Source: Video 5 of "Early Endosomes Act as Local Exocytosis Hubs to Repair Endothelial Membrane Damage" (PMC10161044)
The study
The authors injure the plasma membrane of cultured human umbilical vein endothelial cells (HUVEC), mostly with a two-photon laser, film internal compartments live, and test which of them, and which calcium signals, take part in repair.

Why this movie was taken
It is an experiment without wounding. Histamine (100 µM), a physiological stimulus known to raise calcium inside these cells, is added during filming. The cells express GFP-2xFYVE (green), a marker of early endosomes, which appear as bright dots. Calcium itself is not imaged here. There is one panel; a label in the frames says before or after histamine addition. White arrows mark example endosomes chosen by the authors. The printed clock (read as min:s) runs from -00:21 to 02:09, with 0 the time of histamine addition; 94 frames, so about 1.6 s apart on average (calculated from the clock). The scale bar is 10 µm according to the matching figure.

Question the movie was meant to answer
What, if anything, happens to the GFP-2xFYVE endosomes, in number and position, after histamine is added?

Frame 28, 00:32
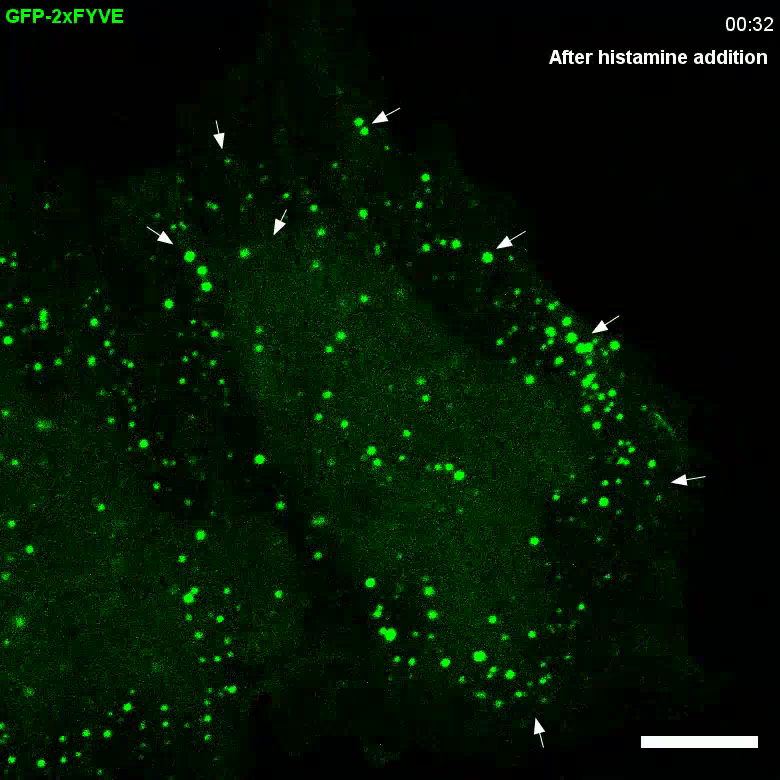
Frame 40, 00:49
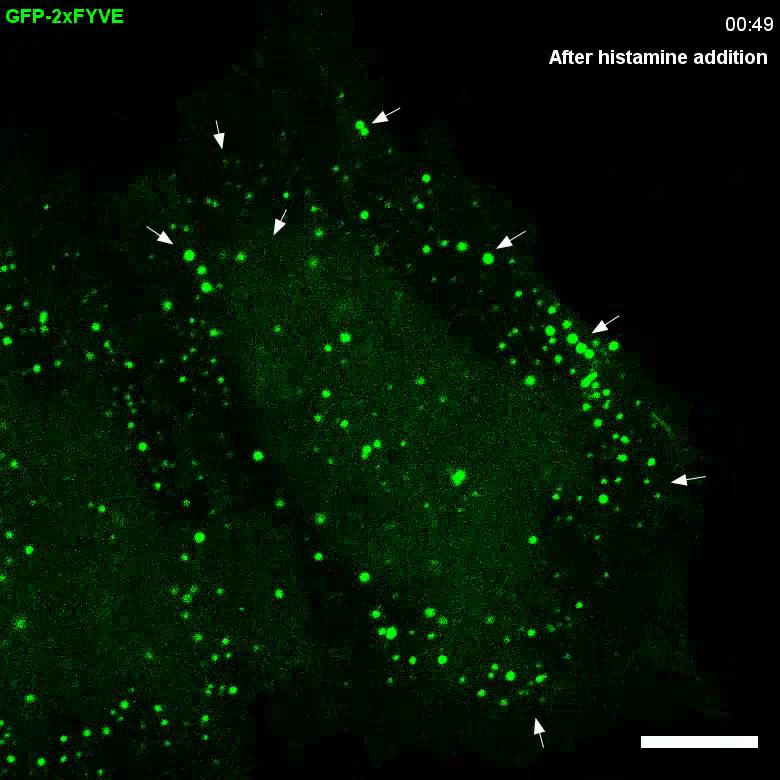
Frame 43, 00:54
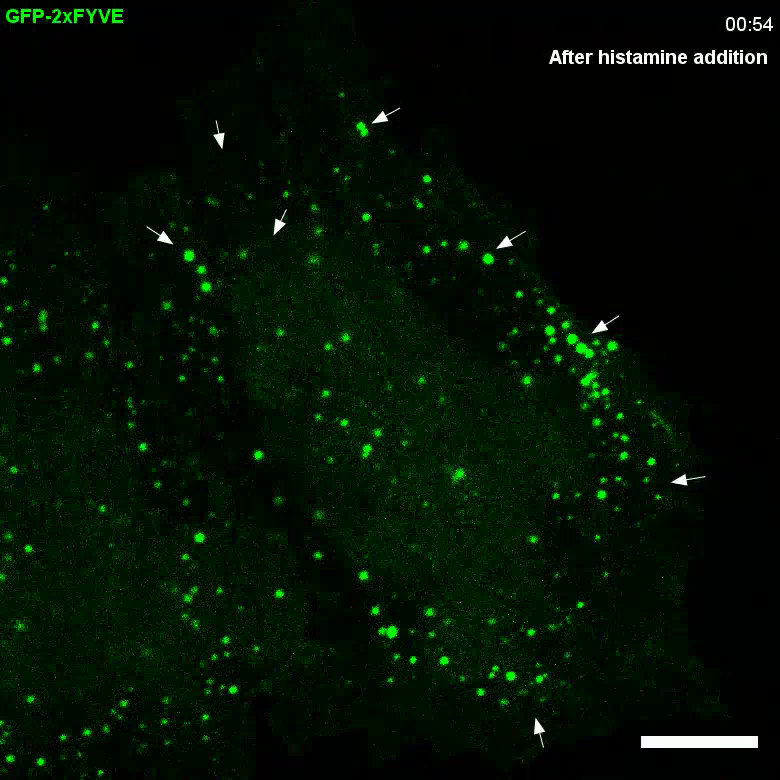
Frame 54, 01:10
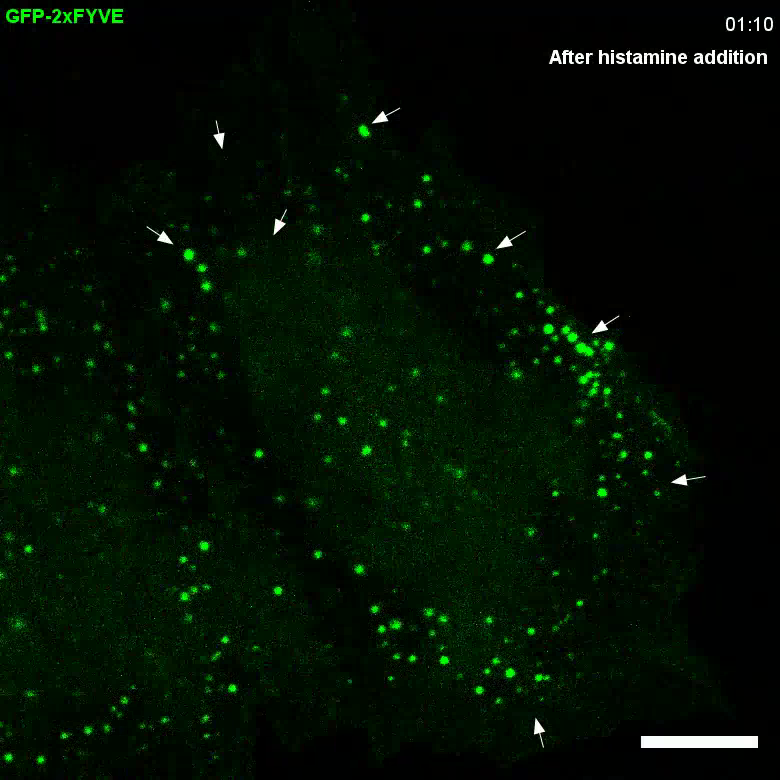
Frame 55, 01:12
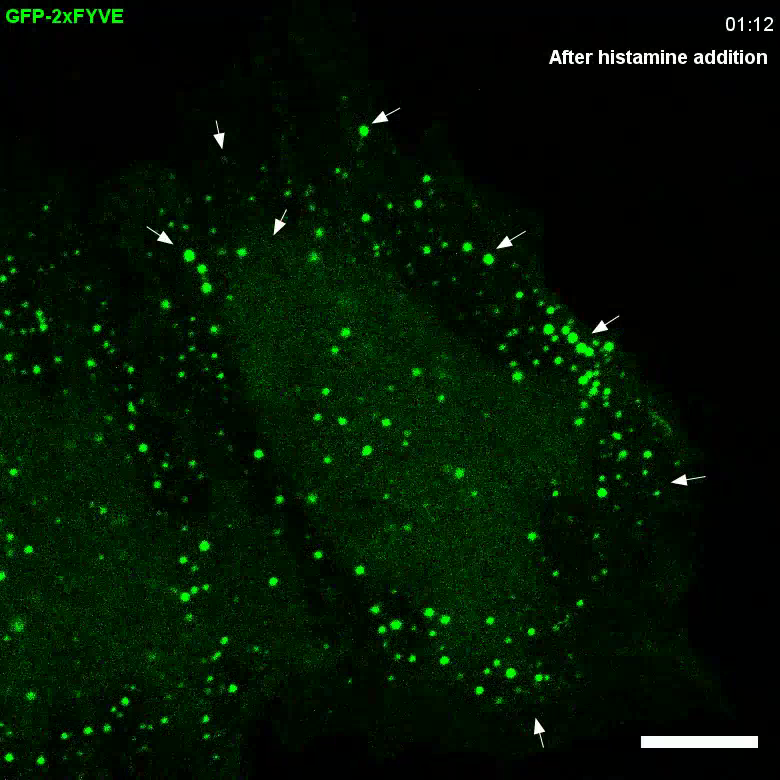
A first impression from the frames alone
Three endosomes consolidate, apparently in stages, into one unusually large round endosome. The three endosomes stay separate and aligned through baseline and the first 30 s of histamine. They then draw together, look elongated at about 00:42 and compact by 00:49. After the blurred interval, a compact body sits beside a faint companion from 01:12 to about 01:29. From about 01:32 to 01:37 the companion is no longer distinct, and the main body looks larger and rounder to the end. This suggests two rounds of homotypic fusion, with rounding of the membrane after each, rather than a single merger. Histamine calcium could favour fusion, but probable contacts also occurred at baseline. The companion may be a neighbour at another depth, and focus recovery coincides with the apparent growth.

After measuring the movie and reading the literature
Three endosomes gather and probably fuse into one
In one cell, three neighbouring early endosomes gather within about ten seconds and are later seen as one larger round body, most simply explained by ordinary endosome fusion (not directly proven); the dim 'companion' looks like a separate out-of-focus spot rather than a second round of fusion, and nothing ties the event to histamine.

What is missing comes first. Membrane fusion needs a z-stack or content mixing, and an effect of histamine needs a vehicle control. None exists here, and the case is one trio in one cell.

Early endosomes constantly meet, dock and fuse. Here one large and two small endosomes lie apart until about 33 s after histamine, and by about 40 s form one lobed object. It stays lobed to frames 44-45. Focus then drops, and at frame 55 a single compact body is seen. The rounding itself was not seen.

The final body is larger than the largest starting endosome. Its area never overlaps the earlier range, and it is larger in 3 of 3 focus-matched bins, 113-118 against 88-92 pixels. A clipped simulation places the observed median, 116, between fusion with one small endosome (101-109) and with both (121). Several results weaken this. One of 23 other round tracks grew more. Against the later baseline one of 15 flux references nearly matched it. The final flux is 80-85% of the sum, and two-body fits still do better than one in the final frames. Fusion with at least one small endosome remains the best reading, at about 0.65.

The two-round story is not supported. The companion is a broad dim spot already fitted while the trio was lobed, and haze remains at its place later. I infer a separate, out-of-focus structure. The apparent growth near 01:32 falls on a refocusing step. Nor is the final body exceptional: another endosome was equally bright at start and end.

The event is not shown to be special to histamine. Three other pairs in the movie become single spots, though their areas do not add up as simple fusion would suggest. One of these pairs touched and parted before histamine. In Video 1, without histamine, a trio gathers and compacts over about 25 s; that cell was wounded, so it is not a resting control. Video 4, sampled by eye, gave none: 1 of 2 movies.

The source paper reports no change in endosome number with histamine, warns that vesicles move in z, and treats homotypic fusion as background. Collision and fusion of EEA1 endosomes are published, also in unstimulated cells; rounding in 20-50 s is published for late endosomes.

Verdict: a probable, ordinary endosome fusion with an over-read second stage, no demonstrated link to histamine, and nothing new in kind.

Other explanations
1. Docked or z-stacked but unfused bodies (about 0.17): final shape is compact, 116 px versus 142-176 px for the lobed cluster, for over a minute; a z-stack arrangement is not excluded, and two-body fits retain an asymmetry.
2. Small bodies left in z and L only became better centred (about 0.18): the lower-left lobe fades while focus falls, growth coincides with refocusing, and one unrelated round spot grew 1.52x. Against: L was sampled at nuclear backgrounds from 35 to 57 and never exceeded 100 px.
3. Companion absorbed in a second fusion (about 0.05): it coexists with the lobed trio and haze persists later.
4. Companion is one of the trio that left in depth (about 0.1, part of rival 2): it lies near one small body's former place, but a spot there is already fitted beside the lobed cluster.
5. Histamine-calcium favoured fusion: cannot tell. No vehicle movie, 21 s baseline; one pair already touched and separated before histamine, and a similar event occurs in Video 1 without histamine.

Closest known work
Nearest, opened in passages: PMC10397212, lattice light-sheet imaging of APPL1/EEA1 endosomes; collisions in series and fusion to a larger endosome, almost no fusions when PI3P is lost. Same: contact then fusion, several partners. Differs: mostly heterotypic, 3D, no histamine.
PMC7194439 (opened): EEA1-GFP vesicles in unstimulated HeLa fuse and divide at low frequency. Same: basal merging in live confocal. Differs: cell type, marker.
PMC11498936 (opened): homotypic late-endosome fusion, single round vesicle in 20-50 s. Same: time scale. Differs: giant late endosomes.
PMC10161044 (source, opened): names homotypic fusion only as background.
PMC9359993 (abstract listing only): kiss-and-run of Rab5 vesicles.
Left as new: nothing in kind; only one example in histamine-treated HUVEC. One search for histamine with endosome fusion found no such paper.

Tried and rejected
Summed signal above background: clipped at 255 and includes a fourth dim spot. Two-Gaussian fits to the final body: favour two bodies statistically, but the second is mostly a weak broad component at the companion side or at a bound; kept as evidence against, not decisive. Block mean of frames 87-94 failed because the body moves. First run on the top pair used a wrong box, repeated in a check. The a check track set included static arrows and labels; repeated with moving tracks only. My earlier statement that the target's growth lies outside all references holds only for flux against frames 2-14 and is withdrawn as a general claim. Merger rate before versus after histamine not attempted: too few baseline frames and focus shifts.

